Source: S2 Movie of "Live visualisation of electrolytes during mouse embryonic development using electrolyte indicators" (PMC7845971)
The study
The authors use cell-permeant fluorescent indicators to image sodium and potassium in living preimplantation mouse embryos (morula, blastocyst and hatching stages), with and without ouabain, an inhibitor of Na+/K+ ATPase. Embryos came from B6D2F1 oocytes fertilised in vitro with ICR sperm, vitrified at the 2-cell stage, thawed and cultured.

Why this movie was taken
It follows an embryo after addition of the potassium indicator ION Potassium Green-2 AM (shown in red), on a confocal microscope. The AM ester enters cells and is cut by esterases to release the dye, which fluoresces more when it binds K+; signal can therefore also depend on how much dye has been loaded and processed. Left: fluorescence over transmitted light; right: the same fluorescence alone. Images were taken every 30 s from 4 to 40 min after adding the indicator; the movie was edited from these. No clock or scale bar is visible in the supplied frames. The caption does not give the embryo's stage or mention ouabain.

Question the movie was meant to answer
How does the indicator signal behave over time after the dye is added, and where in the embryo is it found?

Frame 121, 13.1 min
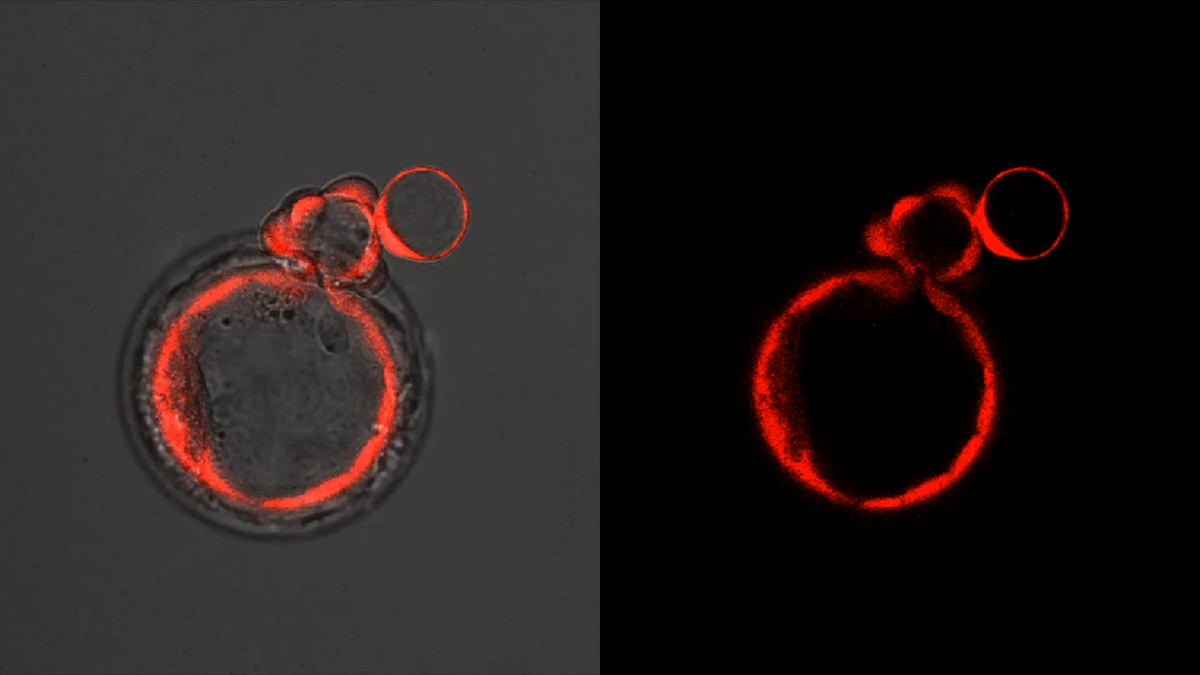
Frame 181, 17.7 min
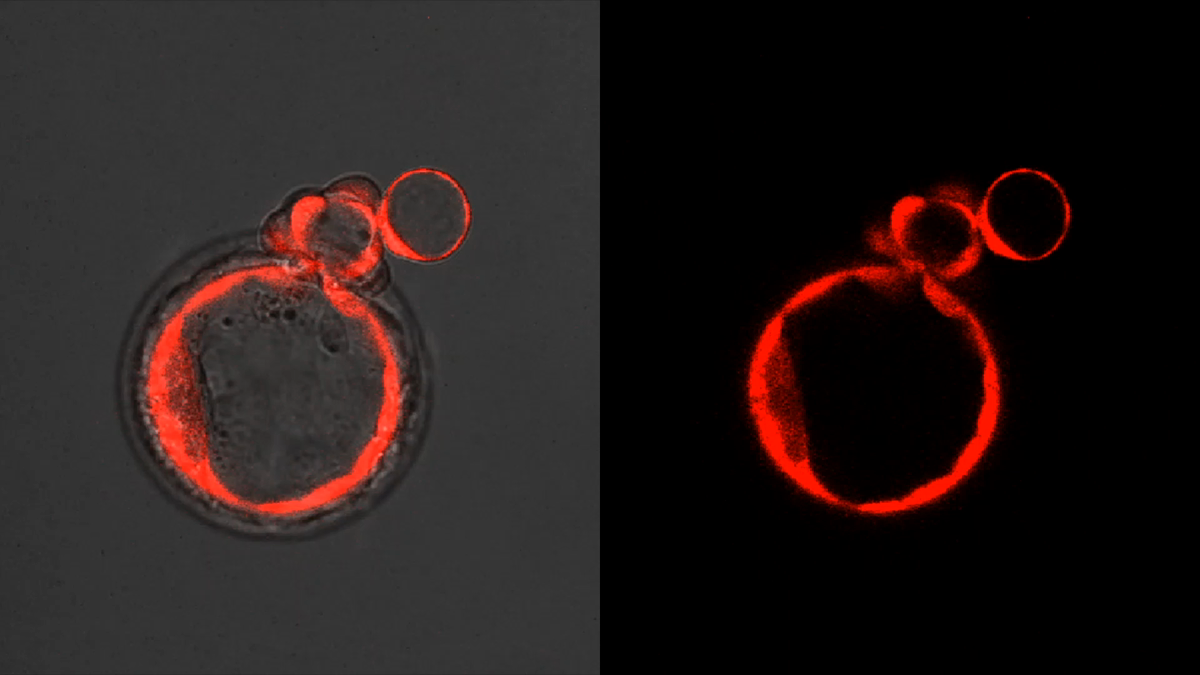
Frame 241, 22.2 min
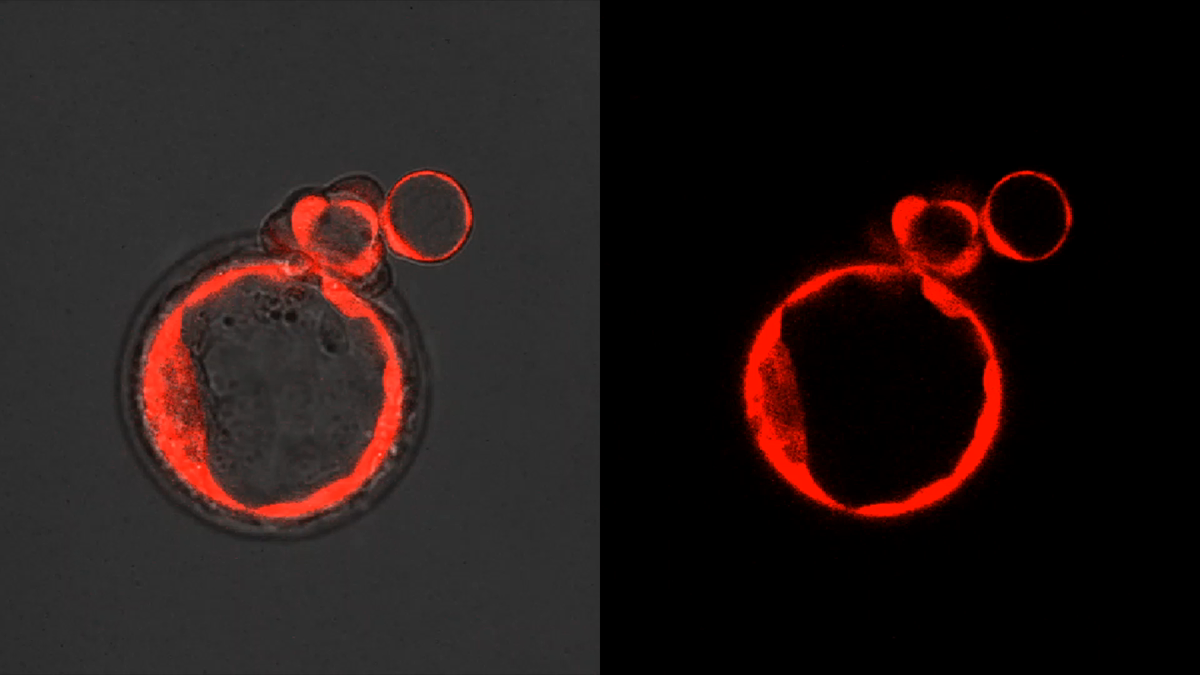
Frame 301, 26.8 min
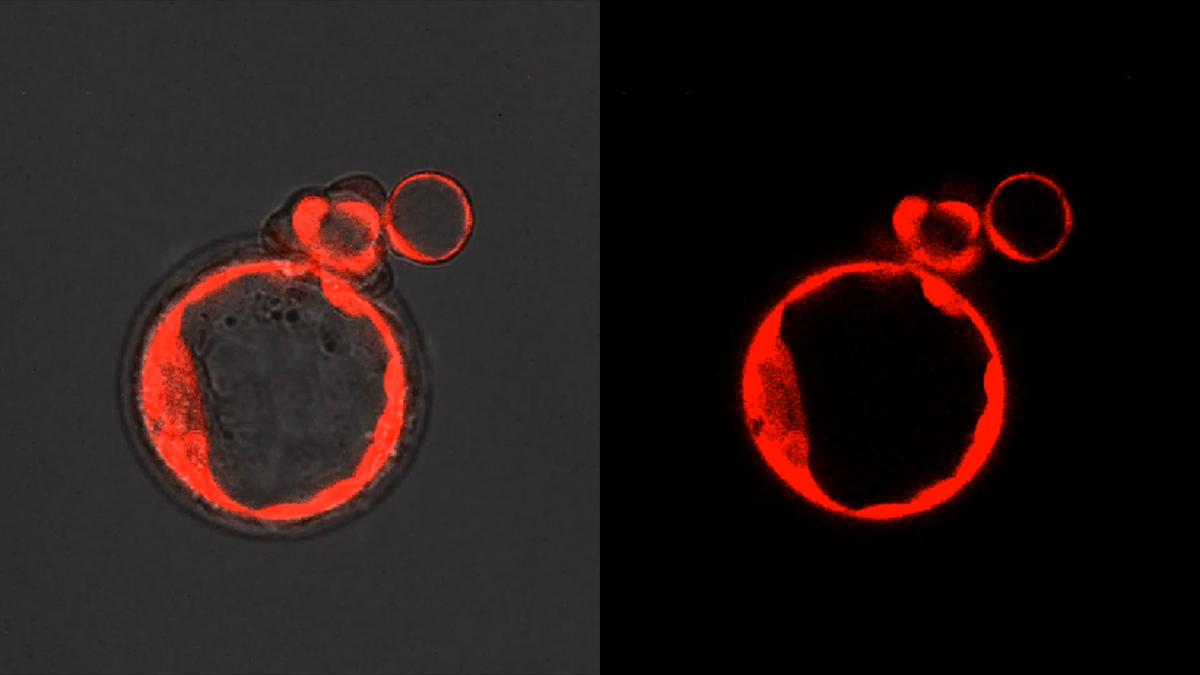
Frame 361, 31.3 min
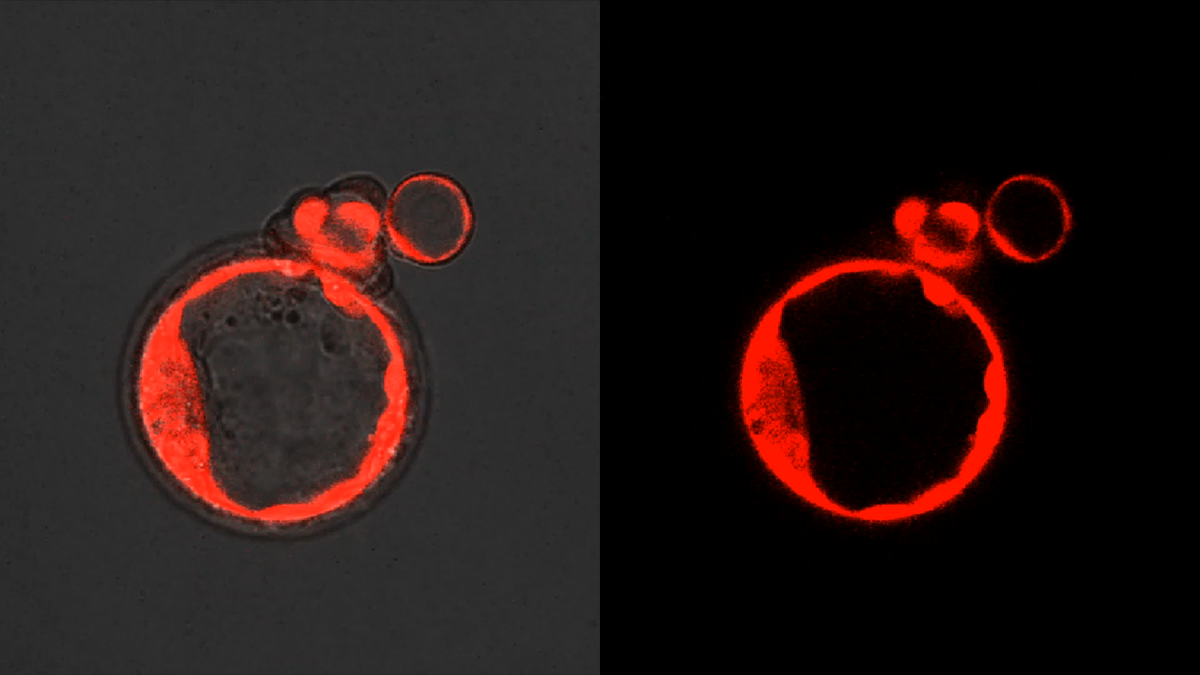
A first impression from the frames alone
Inner cell mass fills from its outer side and settles dimmer than the trophectoderm. Seen: inner cell mass signal becomes visible at about 11-13 min, after the outer wall is bright. It fills from the trophectoderm side toward the cavity, then remains mottled and visibly dimmer at 40 min, with little gain over the last several minutes. Established: AM esters are trapped wherever they are cleaved, so outer cells can intercept dye. Inference: simple delay predicts catch-up, whereas a plateau below the trophectoderm would suggest a difference in dye supply, esterase activity, export pumps or K+. Trophectoderm saturation hides the size of the gap, and focus shifts affect timing.

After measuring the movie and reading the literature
Inner cells take up potassium dye late
In the one embryo filmed with a potassium dye, the outer cells light up first and the signal then spreads inward through the inner cell mass, which is still dimmer at 40 minutes but has not clearly stopped brightening; slow dye entry would explain this, though that cause was not tested and the movie says nothing reliable about potassium.

This rests on one embryo in one optical plane. The tests that would settle cause (a potassium-insensitive dye, exporter block, unsaturated longer imaging) cannot be done on it.

A blastocyst is a sealed epithelial ball, the trophectoderm, holding an inner cell mass (ICM) against one side. A dye added outside must cross that epithelium, whose esterases trap it on the way (established). Does the ICM merely lag, or settle lower in a way that might concern potassium?

The inward filling is real. The embryo swells or shifts in focus during the movie, so I measured at matched fractions of the distance from wall to ICM-cavity border. Deeper tissue crossed every threshold later in 7 of 7 rows: grey level 60 at 9.7 min halfway in, 16.5 min near the cavity. The order survives scaling each depth to its own final level (7 and 6 of 7 rows). At 9 min the inner tissue is plainly visible in transmitted light yet almost dark in fluorescence. Blur from the wall is too small (2.5 against 50 at equal depth). A first attempt to track the border automatically gave mixed order; its overlay showed it following the wrong pixels.

At 40 min the deep ICM reads about 150-160, the middle 220, beside a wall clipped at 255. So it is a gradient, with the deepest part at most about 60% of the trophectoderm, and one row nearly bright throughout.

The claimed plateau is not established. Every depth still rises over 30-40 min. Over the last five minutes two of five depths are flat, and others rise. The rise has slowed. Trophectoderm brightness under the clipping could not be recovered: a synthetic control showed the method itself levels off. Whether the ICM is catching up is unknown.

Delayed, incomplete dye delivery is the simplest explanation, but it is inferred. The paper already says it: citing this movie, it reports no or very weak fluorescence in cells 'not in direct contact with the reagent', and no plateau; its stills show dim inner cells. It omits the inward filling, and 'very weak' understates the 40 min level. Calcein-AM likewise stays in outer layers of tumour spheroids even with P-gp inhibited, and the same group later named uneven uptake as a fault of such indicators. The sodium movie lacks this gradient, which counts against a barrier to all AM dyes, though dye and stage differ.

Lower potassium or dye export in the ICM is not excluded, but nothing here requires it. The use is a caution: brightness by position partly reports dye access.

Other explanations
1. Clipping, blur or motion makes the pattern (5% as main cause): the order exists before saturation, the mural tail is 20 times lower, and the order survives correction for wall movement in 7/7 rows. Against my reading: in-plane ICM thickness grows from 42 to 61 px, so tissue or focus does change, and rates at a given depth mix dye gain with movement.
2. Lower K+ or lower esterase activity in ICM cells (8%): could add to the final gap, and is not excluded. Alone it should not delay the time to half of final level with depth, which is seen; graded esterase or efflux could.
3. Export from ICM cells giving a true plateau (5%): flat slopes at fractions 0.65 and 0.9 in 35-40 min are the only hint; 0.5 and 0.8 rise in 6 of 7 rows.
4. Dye entering from the cavity (2%): predicts the opposite order.

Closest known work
PMC7845971 (source, opened): nearest. Same movie, same dim ICM, same access argument. Left as new: only the timed inward filling in one embryo.
PMC2394330 (opened, passages): calcein-AM restricted to outer layers of 300-400 um tumour spheroids; with nicardipine, P-gp-expressing spheroids still stain only the outer layers, as wild type do. Same kind of gradient; different tissue, dye and size.
PMC12043133 (opened, passages): same group, ratiometric SBFI in mouse trophectoderm; names uneven dye uptake and dye expulsion as faults of single-wavelength indicators; does not measure ICM filling.

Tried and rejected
Fixed ROIs registered to transmitted light: same order, but they sample moving tissue; their apparent flattening of outer ICM after 34 min (0.2 +/- 0.5 per min) is not reproduced at matched fractional depth (0.5: +3.5 +/- 1.3), so I withdraw it. Automatic tracking of the dark transmitted border locked onto the wrong dark pixels inside the ICM and gave mixed order (2-5 of 7 rows); rejected on seeing the overlay, replaced by the edge in a check. Registration before about 10 min is unreliable, so the earliest crossings are approximate. TE brightness under clipping from the outer halo: noisy, biased by edge motion. From the flank slope: seemed to show TE flattening near 300, but a synthetic clipping control levels off at 280-330 too, so neither TE plateau nor ICM catch-up can be claimed. S1 is not a clean control: dye, stage and leakiness differ. Ten searches found no paper timing AM-dye entry into the ICM; not proof of absence.

